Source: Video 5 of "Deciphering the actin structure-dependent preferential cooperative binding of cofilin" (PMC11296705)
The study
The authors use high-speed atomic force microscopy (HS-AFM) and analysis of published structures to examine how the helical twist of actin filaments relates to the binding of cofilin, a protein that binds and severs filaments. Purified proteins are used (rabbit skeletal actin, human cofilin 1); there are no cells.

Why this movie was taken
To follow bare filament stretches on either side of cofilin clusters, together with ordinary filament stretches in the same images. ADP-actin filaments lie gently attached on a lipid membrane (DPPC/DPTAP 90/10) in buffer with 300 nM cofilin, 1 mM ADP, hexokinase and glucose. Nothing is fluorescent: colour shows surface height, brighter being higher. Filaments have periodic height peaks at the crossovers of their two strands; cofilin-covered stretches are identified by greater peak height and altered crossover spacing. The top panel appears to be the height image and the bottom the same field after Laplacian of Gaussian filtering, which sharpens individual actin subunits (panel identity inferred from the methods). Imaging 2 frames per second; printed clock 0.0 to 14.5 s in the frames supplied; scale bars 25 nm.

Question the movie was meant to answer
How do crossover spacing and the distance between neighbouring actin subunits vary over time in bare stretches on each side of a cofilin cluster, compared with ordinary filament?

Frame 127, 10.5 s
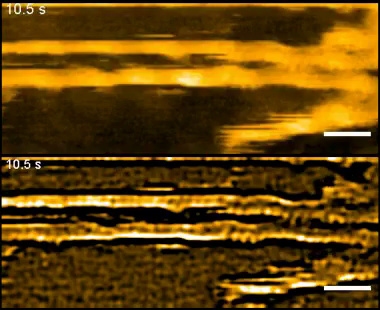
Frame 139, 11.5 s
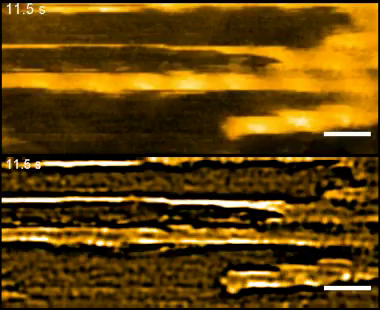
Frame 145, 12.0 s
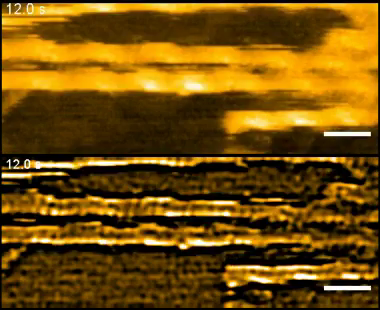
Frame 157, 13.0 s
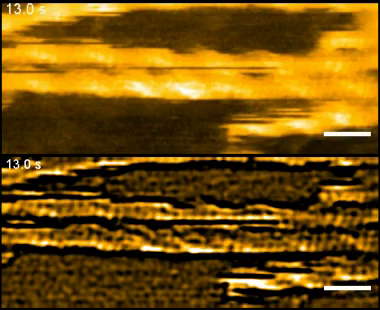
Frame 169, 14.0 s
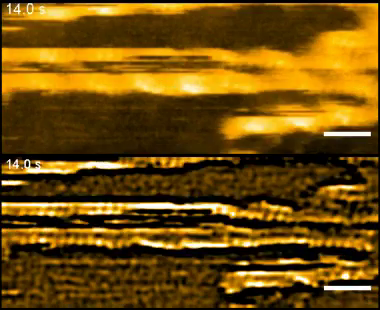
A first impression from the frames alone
After 9.0 s the two cluster edges look similar: a bare-height crossover about 24-25 nm out, then a longer half-turn. Seen: from 9.0 s the crowded-side crossover is mostly at bare-actin height, leaving two tall crossovers. The central tall crossover to the first bare one stays about 59-61 nm apart. Outward, the outer tall crossover to the second low one spans about 57-61 nm (about 25 + 33 nm). Inference: the late cluster may have a short, bare-looking half-turn on both sides. The one-sided reading then depends on calling the crowded-side crossover cofilin-coated, which early frames support. Either bare overtwist can exist on both sides, or low height does not prove bareness and the outward short half-turn may also hold some cofilin. The split crowded-side peak cannot be placed exactly.

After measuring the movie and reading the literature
Cofilin-bound crossover turns low but stays short
In one filament, a crossover at one edge of a small cofilin cluster usually drops to bare-actin height late in the movie but keeps its short cofilin-type spacing in all 10 of those low scans, so both cluster edges look alike, as the authors' own figure legend already says.

Cofilin shortens actin's crossover spacing and makes crossovers taller. Here a small cluster covers three tall crossovers (P2, P3, P4) with bare actin on both sides. The first reader noticed that late in the movie crowded-side P4 is low, so the edges look alike.

What cannot be tested here comes first. Nothing marks cofilin or filament polarity, and my attempt to count subunits failed. Whether the low half-turn is truly bare, and why it is low, is inference. This is one edge of one filament.

The pixels support the observation. Of 30 independent scans, P4 is low in 10 of 12 from 9.0 s onwards, but also in 4 of 18 before. P2 and P3 do not fall. There is no clean switch at 9.0 s: the best change point is 6.5 s, and P4 partly returns at 10.0 and 11.5 s, leaving 12.0-14.5 s as the longest unbroken low run.

The geometry does not change. P3-P4 is 23.6 nm early and 23.2 nm late, P4-P5 35.2 and 35.8 nm. The short position beats the midway position in 14 of 14 low scans, and a control peak placed midway is recovered there. Outward the matching spacings are about 25 and 33 nm; the ordinary filament has 31 nm. Against a simple reading, the late peak is broad and two-lobed, as an intermediate subunit phase could give; but P4 height does not follow P2 height or P2-P3 spacing, as rolling would predict.

The edges look similar late but have different histories. The outward short half-turn was low from the first scan; the crowded one was tall and then lost height. This fits overtwist left behind after decoration and does not show overtwist entering never-bound actin on the second side. Partial occupancy is at least as likely as full loss: AFM sees the top only, the height flickers, and in simulations two or three cofilins hold the shape.

The paper already says this. The legend of Figure 6-figure supplement 1 states that P4 was decorated, that the supertwist persists after cofilin removal, and that it resembles the bare pointed-side half-turn. Figures 5, 6 and 5-figure supplement 1 show other filaments and no such loss. A longer barbed-side half helix was reported in 2015.

What remains is a time course and a caution: a polarity rule based on the shorter bare half helix is ambiguous once a decorated edge turns low. The early scans still support the authors' assignment. Three other movies gave no usable repeat, and one coarse event in Video 9 leans against persistence.

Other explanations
(a) Partial occupancy (only tip-facing cofilin lost, the rest holds the twist): about 50%, a sub-case of the best explanation. For: early low scans that return, unchanged spacing, AFM sees only the top; simulations in which 2-3 bound cofilins hold the shape and 1 does not (PMC7961102). Against: nothing direct; edge position near P4 shifts about 1.6 px but the ridge shifts too.
(b) Fully bare half-turn held overtwisted by its surroundings: about 25%, the other sub-case. For: P3-P5 constant. Against: flicker allows rebinding between low runs; the uninterrupted low run is only 12.0-14.5 s; ablated cofilactin actin deforms quickly in simulation.
(c) Rolling or subunit phase: about 15%. For: two-lobed low peak; Ngo 2015 gives up to 2.5 nm position error. Against: P4/P3 is not correlated with P2-P3 spacing (rho -0.05, p 0.80) or with relative P2 height (rho -0.07, p 0.71).
(d) Tip or contrast artefact: under 5%; other peaks keep height.
(e) Polarity misassigned, or overtwist truly propagates both ways: about 5%. The long P4-P5 existed while P4 was tall.

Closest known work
PMC11296705 (source, opened): same filament, same statement. Left as new: only the P4 height and position time course, and the flicker.
PMC4337605 (Ngo 2015, opened in passages): nearest independent paper. With S1 polarity markers, first bare half helix in ADP 28.7 nm on the P-end side, 38.4 nm on the B-end side; second neighbours 36.7-36.9 nm; passive compensating untwisting proposed. Same: short one side, slightly long on the other. Differs: the passages read do not treat a half-turn that lost cofilin.
PMC7961102 (opened in passages): simulations, twist changes over 1-3 subunits at both boundaries; removing cofilin destabilises actin; 2-3 bound cofilins hold the shape. No AFM.
PMC4740740 (not opened, abstract opening only): cofilin-actin fusion affects neighbouring subunits.

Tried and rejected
'Persists at least 5.5 s' was withdrawn: P4 partly returns at 10.0 and 11.5 s, so only 12.0-14.5 s is an unbroken low run. A clean switch at 9.0 s was rejected. Raw late P4 maxima (17-24 nm) and a windowed centroid (biased by the P3 shoulder) were replaced by fits with an injection control. Subunit spacing from the filtered panel gave unreliable values (4.9-6.8 nm with SD 0.6-1.2, inconsistent between the same segments early and late), so no subunit count is claimed. Lateral width was inconclusive. Video 9 was too coarse.

